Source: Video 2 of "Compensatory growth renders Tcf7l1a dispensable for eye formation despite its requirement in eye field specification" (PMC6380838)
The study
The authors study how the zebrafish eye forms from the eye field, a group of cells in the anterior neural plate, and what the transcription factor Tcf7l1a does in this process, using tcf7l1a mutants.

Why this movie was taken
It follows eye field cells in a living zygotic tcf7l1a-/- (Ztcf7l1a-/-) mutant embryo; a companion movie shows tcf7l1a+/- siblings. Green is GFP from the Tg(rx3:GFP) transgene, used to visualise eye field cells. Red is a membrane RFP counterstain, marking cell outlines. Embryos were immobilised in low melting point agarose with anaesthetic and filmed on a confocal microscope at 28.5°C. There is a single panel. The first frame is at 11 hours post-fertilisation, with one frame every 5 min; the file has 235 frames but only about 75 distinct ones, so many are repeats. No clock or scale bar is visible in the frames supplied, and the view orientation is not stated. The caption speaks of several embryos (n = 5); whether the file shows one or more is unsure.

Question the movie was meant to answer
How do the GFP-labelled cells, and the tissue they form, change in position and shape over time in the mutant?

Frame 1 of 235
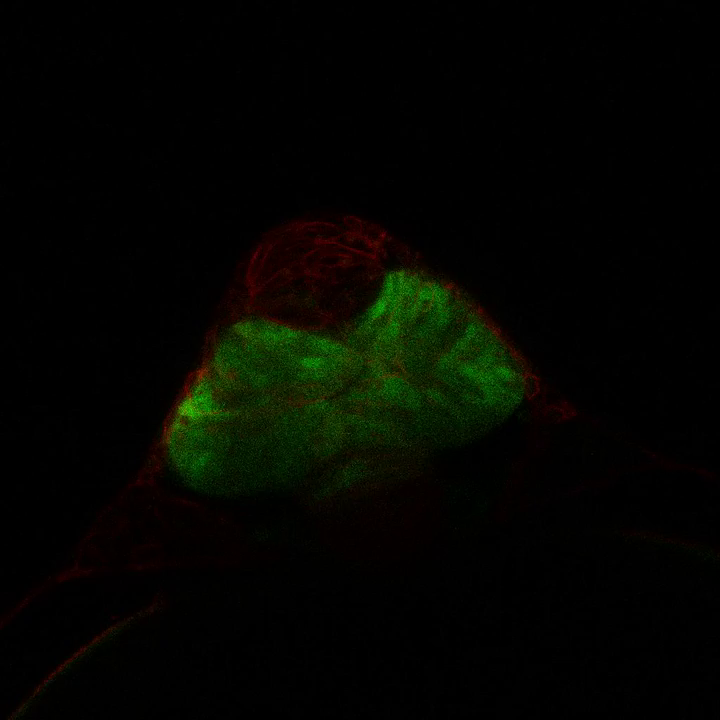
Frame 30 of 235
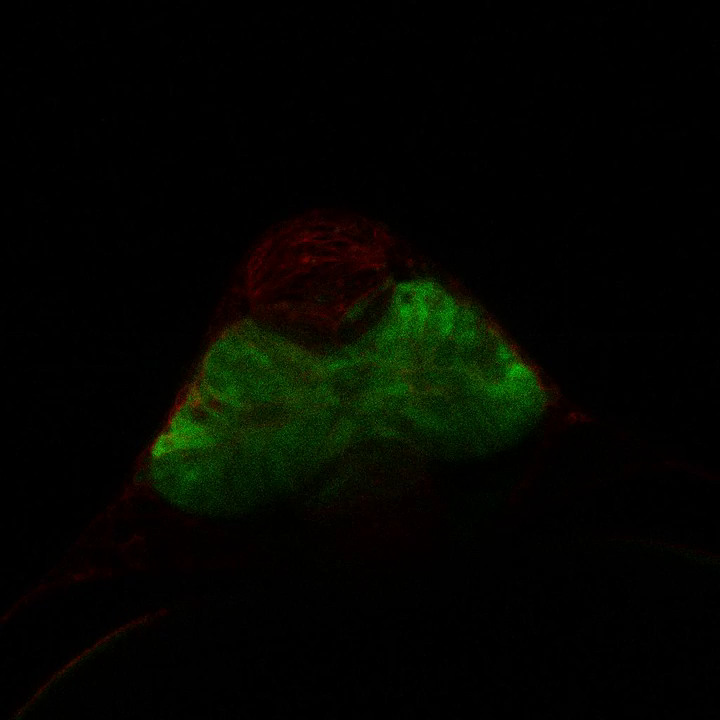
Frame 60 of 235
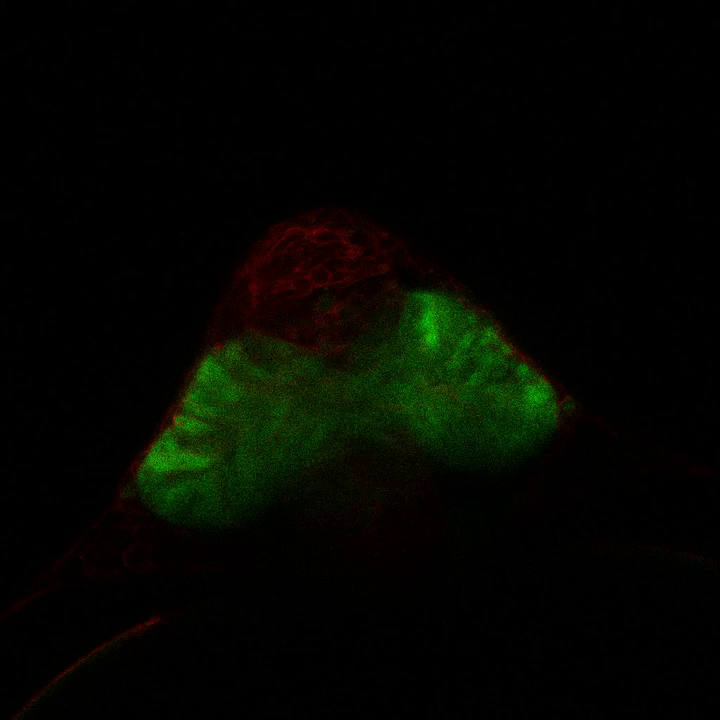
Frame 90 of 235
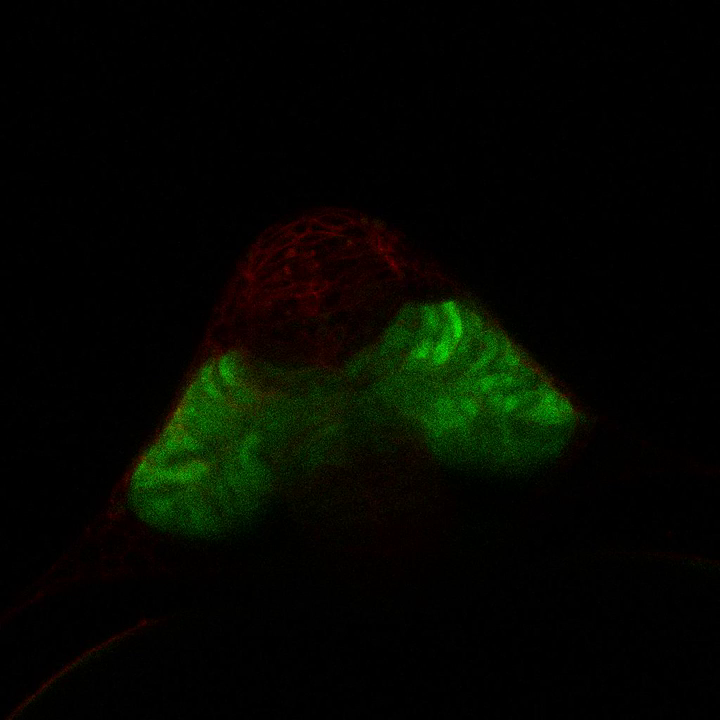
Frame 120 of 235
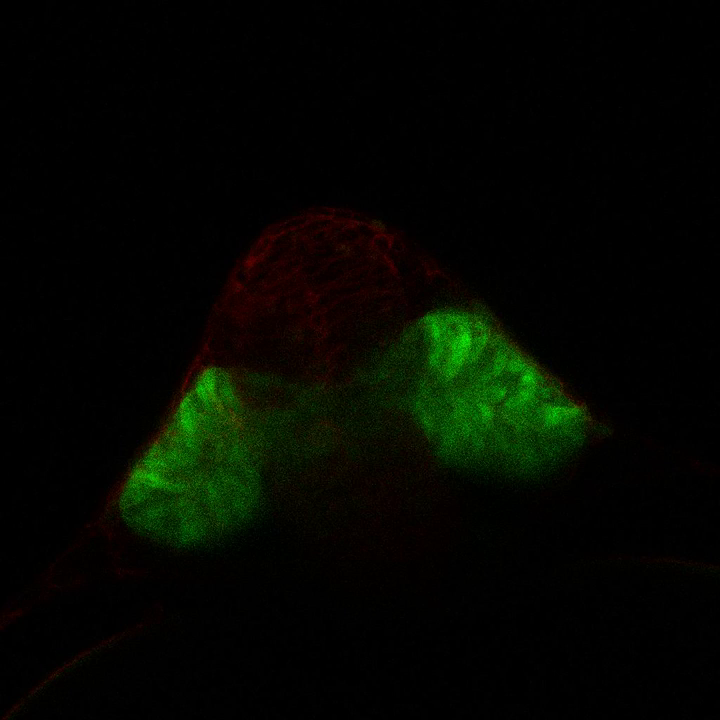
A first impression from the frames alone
Membrane RFP lines converge inside the eye field before the vesicles separate, possibly a nascent apical seam. Frames: thin RFP-rich streaks meet near the centre of the GFP mass from frame 1. They stay recognisable in the larger lobe's core at about frames 14-27, and a roughly horizontal streak runs there at about frames 40-60, while outer-wall columns point inward toward this zone. The notes recorded no open lumen but did not follow this line. Established: in zebrafish, eye field cells polarise early and the vesicle lumen forms where apical surfaces meet. Inference: the streaks could be apical membrane gathering before a lumen opens, so apical-basal organisation would begin early without zygotic Tcf7l1a. Closely packed membranes seen edge-on could look the same.

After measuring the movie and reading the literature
Inner membrane seam in mutant eye field
In one zebrafish embryo filmed as a mutant for the eye gene tcf7l1a, a bright membrane line sits halfway through one of the two lobes of the early eye tissue, probably where the inner faces of cells meet, as already known in normal embryos; no marker proves it.

Before the zebrafish eye field splits into two vesicles, its upper and lower cell layers face each other, and their apical ends meet in a seam that later becomes the lumen. The first reader saw membrane-RFP lines inside a tcf7l1a mutant eye field and suspected this seam.

The deciding test, an apical marker on the lines, cannot be run here. My substitute, asking whether cell axes point at the line, failed its sibling control or disagreed between channels. What follows is therefore position and persistence, in one embryo per genotype.

A line is there in 1 of 2 mutant lobes. In the right lobe a Y-shaped membrane figure is present at 11 hpf and condenses to a short streak over 75 minutes. It was found in 16 of 16 distinct frames with mean contrast score 5.4, is 1.7-1.9 times brighter than its surroundings in red and flat in green, and lies at 0.47-0.63 of tissue depth. It is the most persistent of 9-11 independent tracks, a fairer number than my first 1,215 merging ones. A midline streak at the same depth is seen only in the first four distinct frames and does not last; the left lobe has brighter single-frame peaks, some off mid-depth. So lines converging from the midline are only partly confirmed. The streak moved as far as the lobe tip, so its movement is passive.

It is not peculiar to the mutant. The sibling has a stronger focus in 1 of 2 vesicles. There, the one division I noticed took place against the focus: a cell rounded up and a wall appeared across it while the focus stayed. Divisions in this epithelium are known to be apical, so the sibling focus is probably apical. No such division was identified at the mutant streak.

The source paper's Fig 4M shows ZO1 lines at mid-depth in a wild-type eye field at 12 hpf. PMC3898423, which I opened, describes early eye-field polarity by ZO-1, aPKC and Pard3. I put the apical seam at 0.65 for the mutant streak; bright outlines of a few cells, at 0.25, are not excluded, since a sibling track elsewhere was as strong as the streak.

The source text says only that evagination proceeds as in siblings, and its stills are GFP only, headed MZ against a legend saying Z, so the genotype is uncertain. What is left as new is small: one such streak in a mutant whose rx3 is reported at 26%, where early pard6gb is reported to need Rx3. That polarity tolerates low rx3 is untested.

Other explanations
1. Outlines of one or a few brightly labelled cells cut obliquely, about 0.25. For: Y and ring shapes early; uneven RFP; only 1 of 2 lobes; a sibling track elsewhere has the same mean z (5.2-5.4), so this strength is not itself diagnostic. Against: constant mid-depth for 75 min, elongation along the left-right axis.
2. A Pard-positive rosette among core cells rather than the continuous seam, about 0.08. For: published rosettes (PMC3898423). Against: elongated streak. It is still apical contact.
3. Bleed-through, noise, compression, repeated frames, about 0.02. Against: green flat along the track, no correlation, distinct frames used.
4. Outer tissue boundary, below 0.01: the streak lies inside GFP-positive tissue.

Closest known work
Nearest opened: PMC3898423 (passages). Same: transverse live imaging with membrane RFP/GFP; rx3:GFP with ZO-1; punctate ZO-1/aPKC in the central eye field at 3-4 somites, coherent apical midline domain from 6, apical mitoses. Differs: no tcf7l1a mutant. It also reports early pard6gb expression lost without Rx3. Left as new: only a membrane streak of the same kind in one tcf7l1a mutant lobe.
PMC6380838 (source, opened, passages and figures): ZO1 in wild type only (Fig 4M).
PMC4190348 (rx3 mutant transcriptome) and PMC3623869 (neural rod polarisation timing): not opened, openings seen; different questions.

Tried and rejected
Whole-lobe convergence of cell axes: failed its sibling control. Local ring version: inconsistent between channels. The 1,215-track null overstated independence: 9-11 independent tracks. Lateral shift as evidence for an apical surface: dropped, streak and lobe tip moved equally. Persistent left-lobe or midline partner: not found. Bleed-through: rejected. Mutant-specific early polarity: rejected, sibling focus present from its first frame. Open lumen: none seen to distinct frame 43, by eye. Genotype difference in lateral position: not interpreted, planes and tilts differ.

